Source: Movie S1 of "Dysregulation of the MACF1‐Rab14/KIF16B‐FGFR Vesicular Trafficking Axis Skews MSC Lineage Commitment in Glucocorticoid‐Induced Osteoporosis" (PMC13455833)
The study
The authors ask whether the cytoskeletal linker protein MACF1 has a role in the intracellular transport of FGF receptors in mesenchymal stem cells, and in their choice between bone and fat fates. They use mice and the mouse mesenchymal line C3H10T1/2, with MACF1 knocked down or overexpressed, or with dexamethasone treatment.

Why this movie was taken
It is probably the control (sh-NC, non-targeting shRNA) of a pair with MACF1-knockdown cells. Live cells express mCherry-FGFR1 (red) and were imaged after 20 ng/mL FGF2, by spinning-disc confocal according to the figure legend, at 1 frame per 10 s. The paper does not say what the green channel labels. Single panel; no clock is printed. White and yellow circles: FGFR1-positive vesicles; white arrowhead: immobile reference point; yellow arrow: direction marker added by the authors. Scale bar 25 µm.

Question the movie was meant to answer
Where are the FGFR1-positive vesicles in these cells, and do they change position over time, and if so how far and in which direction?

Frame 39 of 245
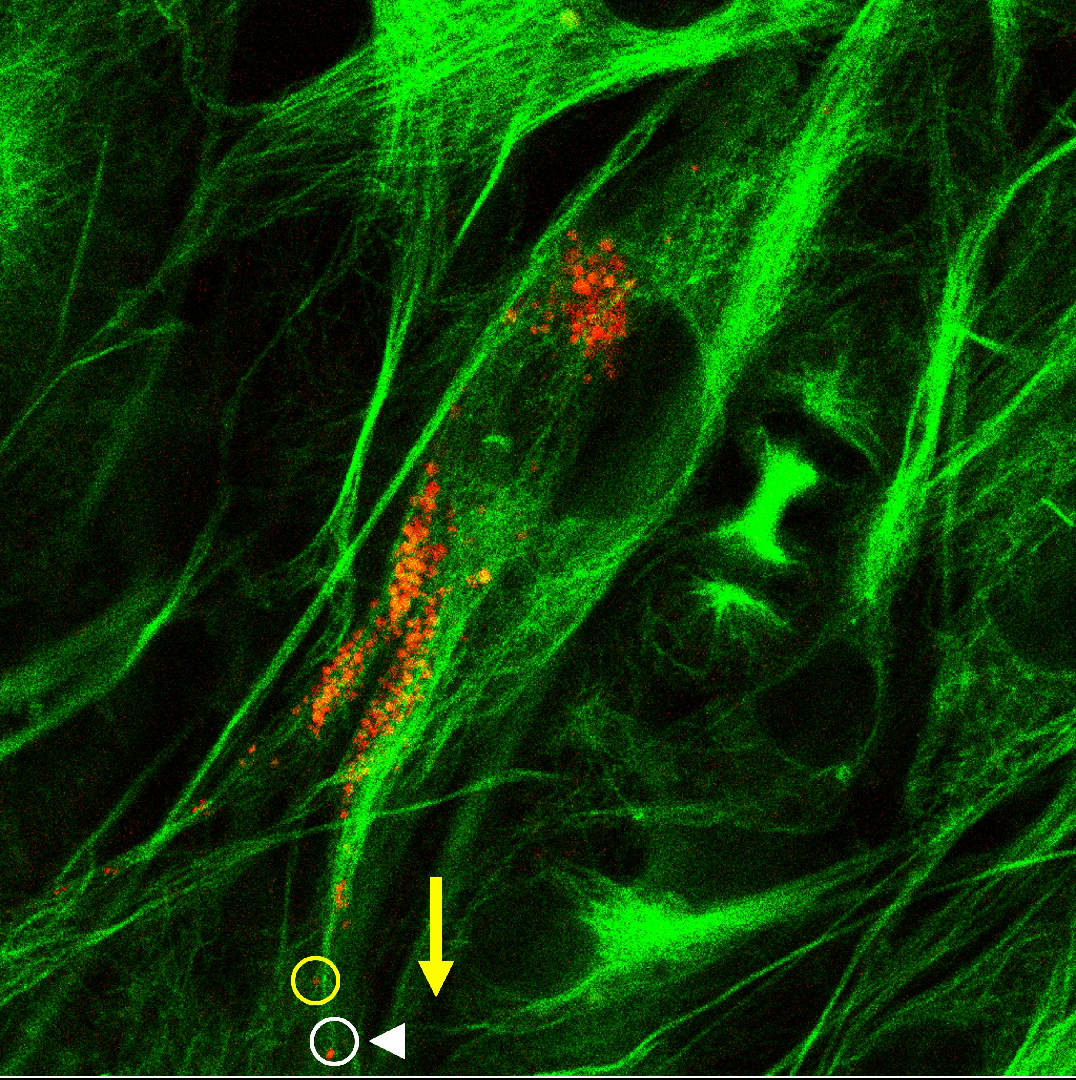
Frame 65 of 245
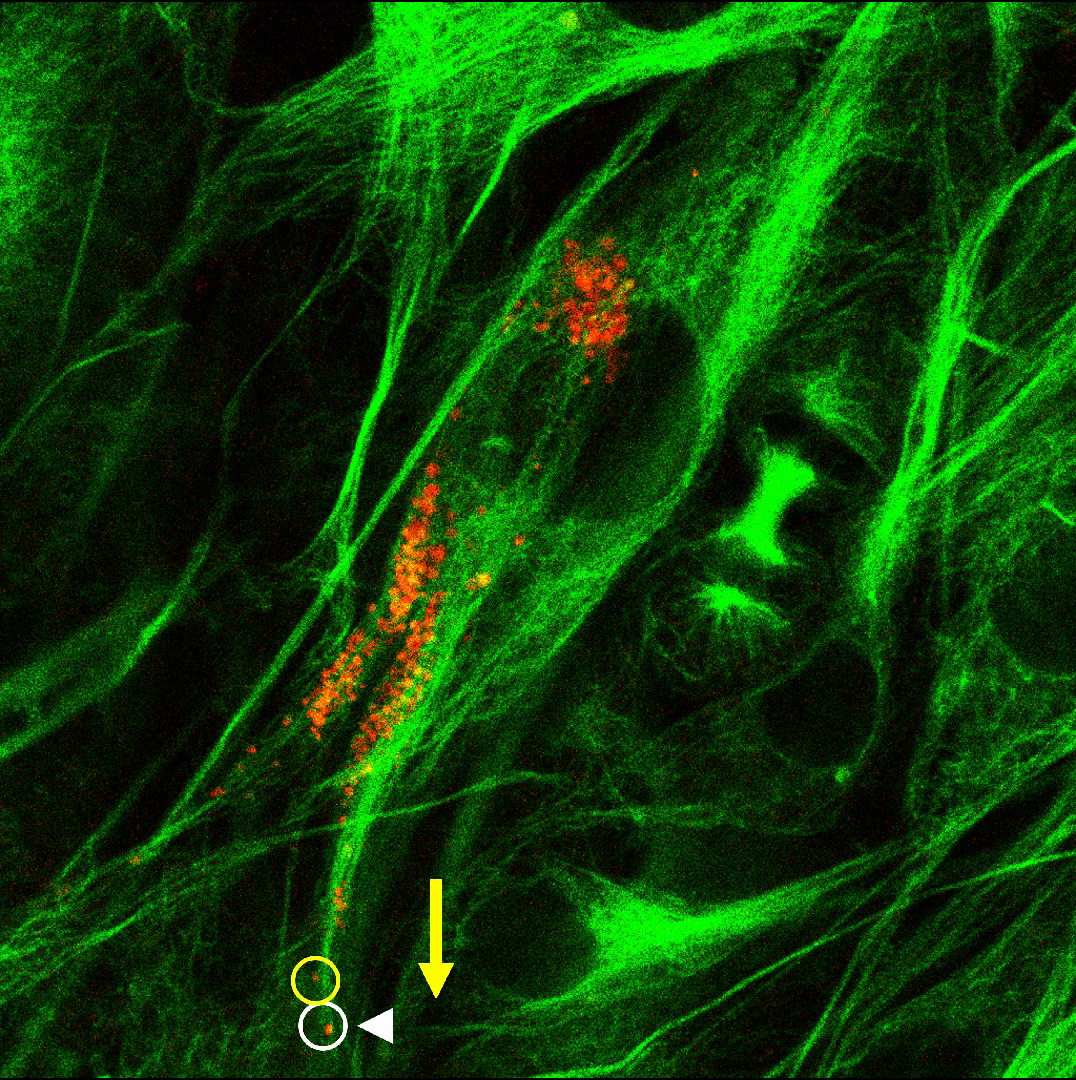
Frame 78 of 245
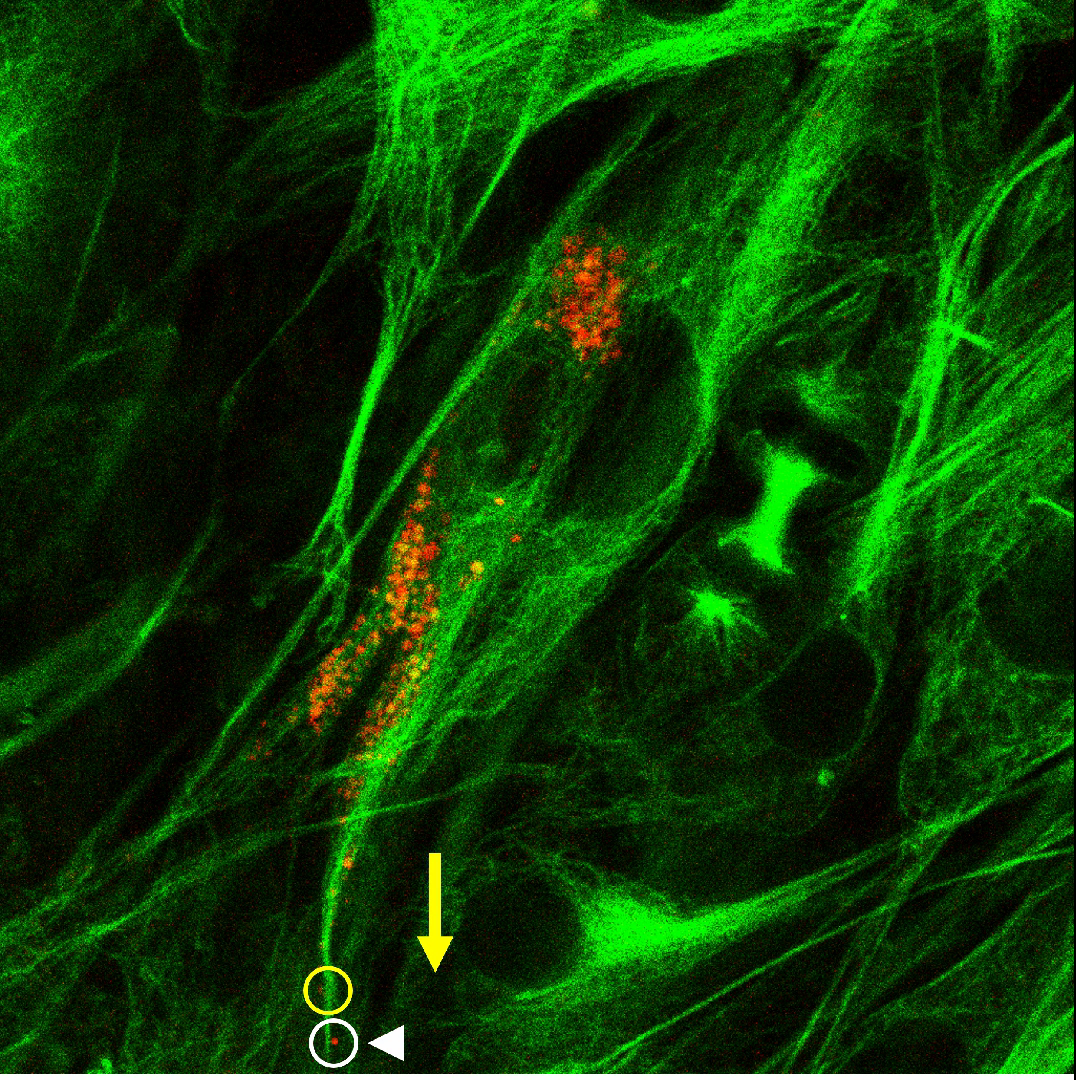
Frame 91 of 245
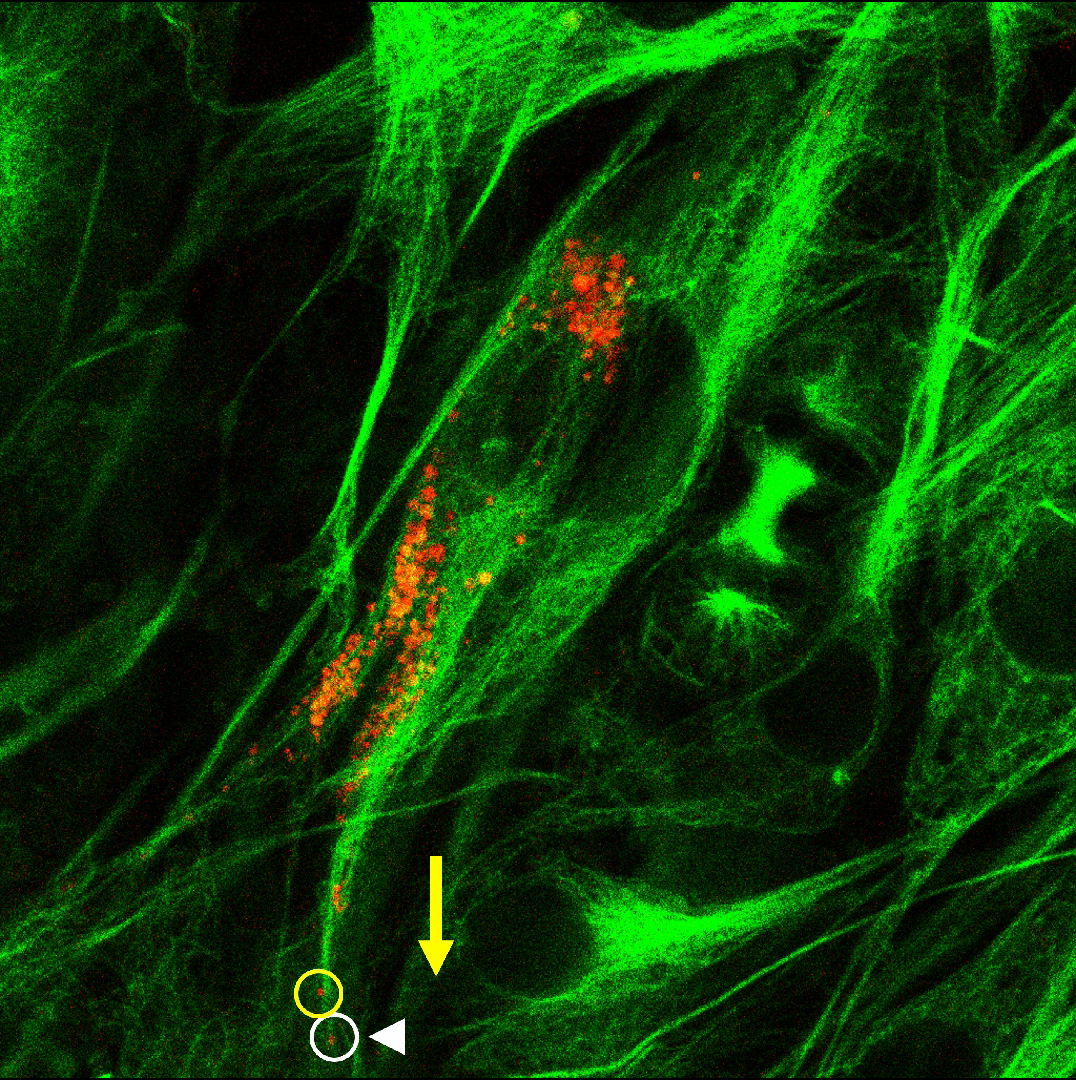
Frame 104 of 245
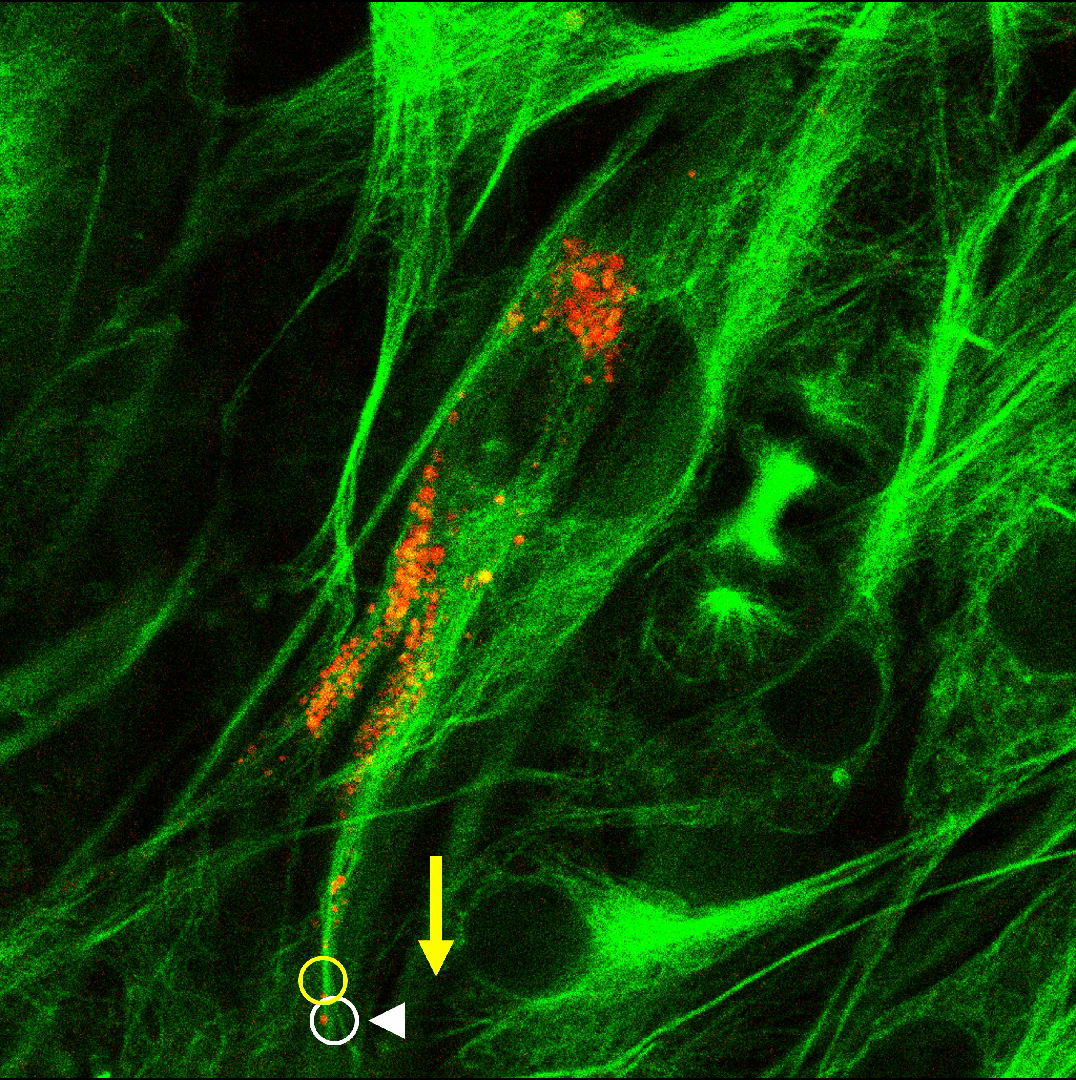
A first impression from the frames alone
The images are probably not shown in time order. Seen: the scene jumps and then returns. Frame 91 resembles frame 1 more than frame 78, frame 169 resembles frame 104 more than frame 157, and frame 208 resembles frame 78 more than frame 195. Filaments, FGFR1 spots and the neighbour's spindle change together, and one alternative order makes all three smooth. Established: late-anaphase spindles do not normally lengthen and shorten repeatedly. Inference: the time points are permuted, or a focus sweep is interleaved, so the apparent back-and-forth transport and any speed or direction taken from the movie as shown are unsafe.

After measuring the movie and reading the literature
Control movie's images are out of time order
The published control movie of FGF receptor vesicles is a slideshow of 15 still images whose order does not match the order in which the cells changed, so vesicle speed and direction cannot safely be read from it.

What could not be tested comes first: there are no raw timestamps or z positions, and the paper's figures of this experiment could not be opened. The claim concerns one movie of one field.

That movie is a slideshow of 15 stills. The first reader's three resemblances all hold; for example frame 208 almost repeats frame 78 (difference 0.022) but not its displayed predecessor, frame 195 (0.086).

Ordered blindly by similarity, seven separate data sets (five green areas, two red FGFR1 clusters) gave one identical order: 3-2-4-1-6-7-12-8-13-10-11-14-9-5-15. It returned in 40 of 40 resamples, and in both red clusters after green bleed-through was removed. In that order the dividing neighbour's spindle pole leaves the midzone almost steadily, 73.7 to 92.1 px; as displayed it leaps from 73.9 to 90.8 and falls back to 78.0. Unconnected cells jumping and returning in the same images point to the file, not the biology.

The control works: S2, S3 and S4 return their displayed sequence, except that S2 and S3 open with a still that belongs beside the last. Interior scrambling is therefore seen in 1 of 4 FGFR1 movies. S5 and S6 cannot test it.

Could focus have wandered while time ran correctly? Stills 5 and 15 would then be 100 s apart, yet they differ by 0.023; the smallest such difference in three ordered movies is 0.076. Against me, a sharpness measure rises with displayed order about as well as with recovered order (0.76 vs 0.71), although its steps are smoother after reordering; a noise clock failed its control. I put permutation at 87% and focus at 9%. Direction is weaker, about 70%, resting on spindle elongation and late dimming.

For the biology the consequence is limited. The gap between yellow and white circles shrinks steadily as displayed (rho -0.90) and less in recovered order (-0.50, p = 0.056). The yellow circle still drifts along the arrow in recovered order (0.62 vs 0.75), so transport is not disproved. In the last still both circles enclose one spot while a fainter one lies outside. My own candidate vesicle track was no smoother after reordering. Speed and direction from this file are unsafe in either order; the published velocities themselves are untested.

The passages read do not mention any of this. The nearest opened related work, PMC10494930, concerns KIF16B/Rab14 transport, not ordering. How the order arose is unknown; a slide-assembly slip would suffice. This is a presentation fault worth correcting, not new biology.

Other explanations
1. Focus wandered and returned while time order is intact, about 9%. For: whole field changes together; sharpness measure correlates with displayed order (0.82/0.76). Against: stills 5 and 15 would be 100 s apart yet differ by 0.023, where the minimum in three ordered movies is 0.076-0.086; sharpness steps are smoother after reordering. 2. A z-series presented as time, about 3%. For: single smooth axis. Against: sideways shift of pole and spots; z metadata needed. 3. Real reversible motion or spindle oscillation, <1%: unrelated cells jump in the same images. 4. Registration, compression or contrast artefact, <1%: 40/40 bootstraps, and S2-S4 give the displayed sequence with the same code.

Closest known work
Nearest opened: PMC13455833, the source (passages): same movie, read as anterograde transport; misorder not mentioned. PMC10494930 (opened, passages): KIF16B on Rab14-positive vesicles in macrophages, 1 image/2.5 s, about 0.35 um/s for MT1-MMP vesicles; cites Ueno 2011 for FGFR2, which I searched for and did not find in the collection. Same transport biology, no ordering issue. PMC1853238 (opened, passages): anaphase B elongation in HeLa; supports only the general direction of spindle change. PMC5192431 (abstract only). Searches for ordering unstamped images or misordered movies returned nothing relevant. New: only the recovered order of this one file.

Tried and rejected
Lexicographic file sorting as the cause: ranks do not fit (inspection only). Green bleaching as a clock: not monotonic. Photon noise as a clock: fails its own control, rising in only 1 of 3 ordered movies. Sharpness as a test of focus: trends with both orders, so it does not separate them by trend. Single-vesicle track: my candidate for the yellow-circled spot is not smoother after reordering (path 93 vs 83 px displayed, net 17 px), which counts against using reordering to rescue vesicle motion. The circled spot's y still moves along the arrow in recovered order (yellow circle y, rho 0.62 vs 0.75 displayed), so reordering does not abolish that trend. S5, S6 as controls: uninformative. Figures: refused.

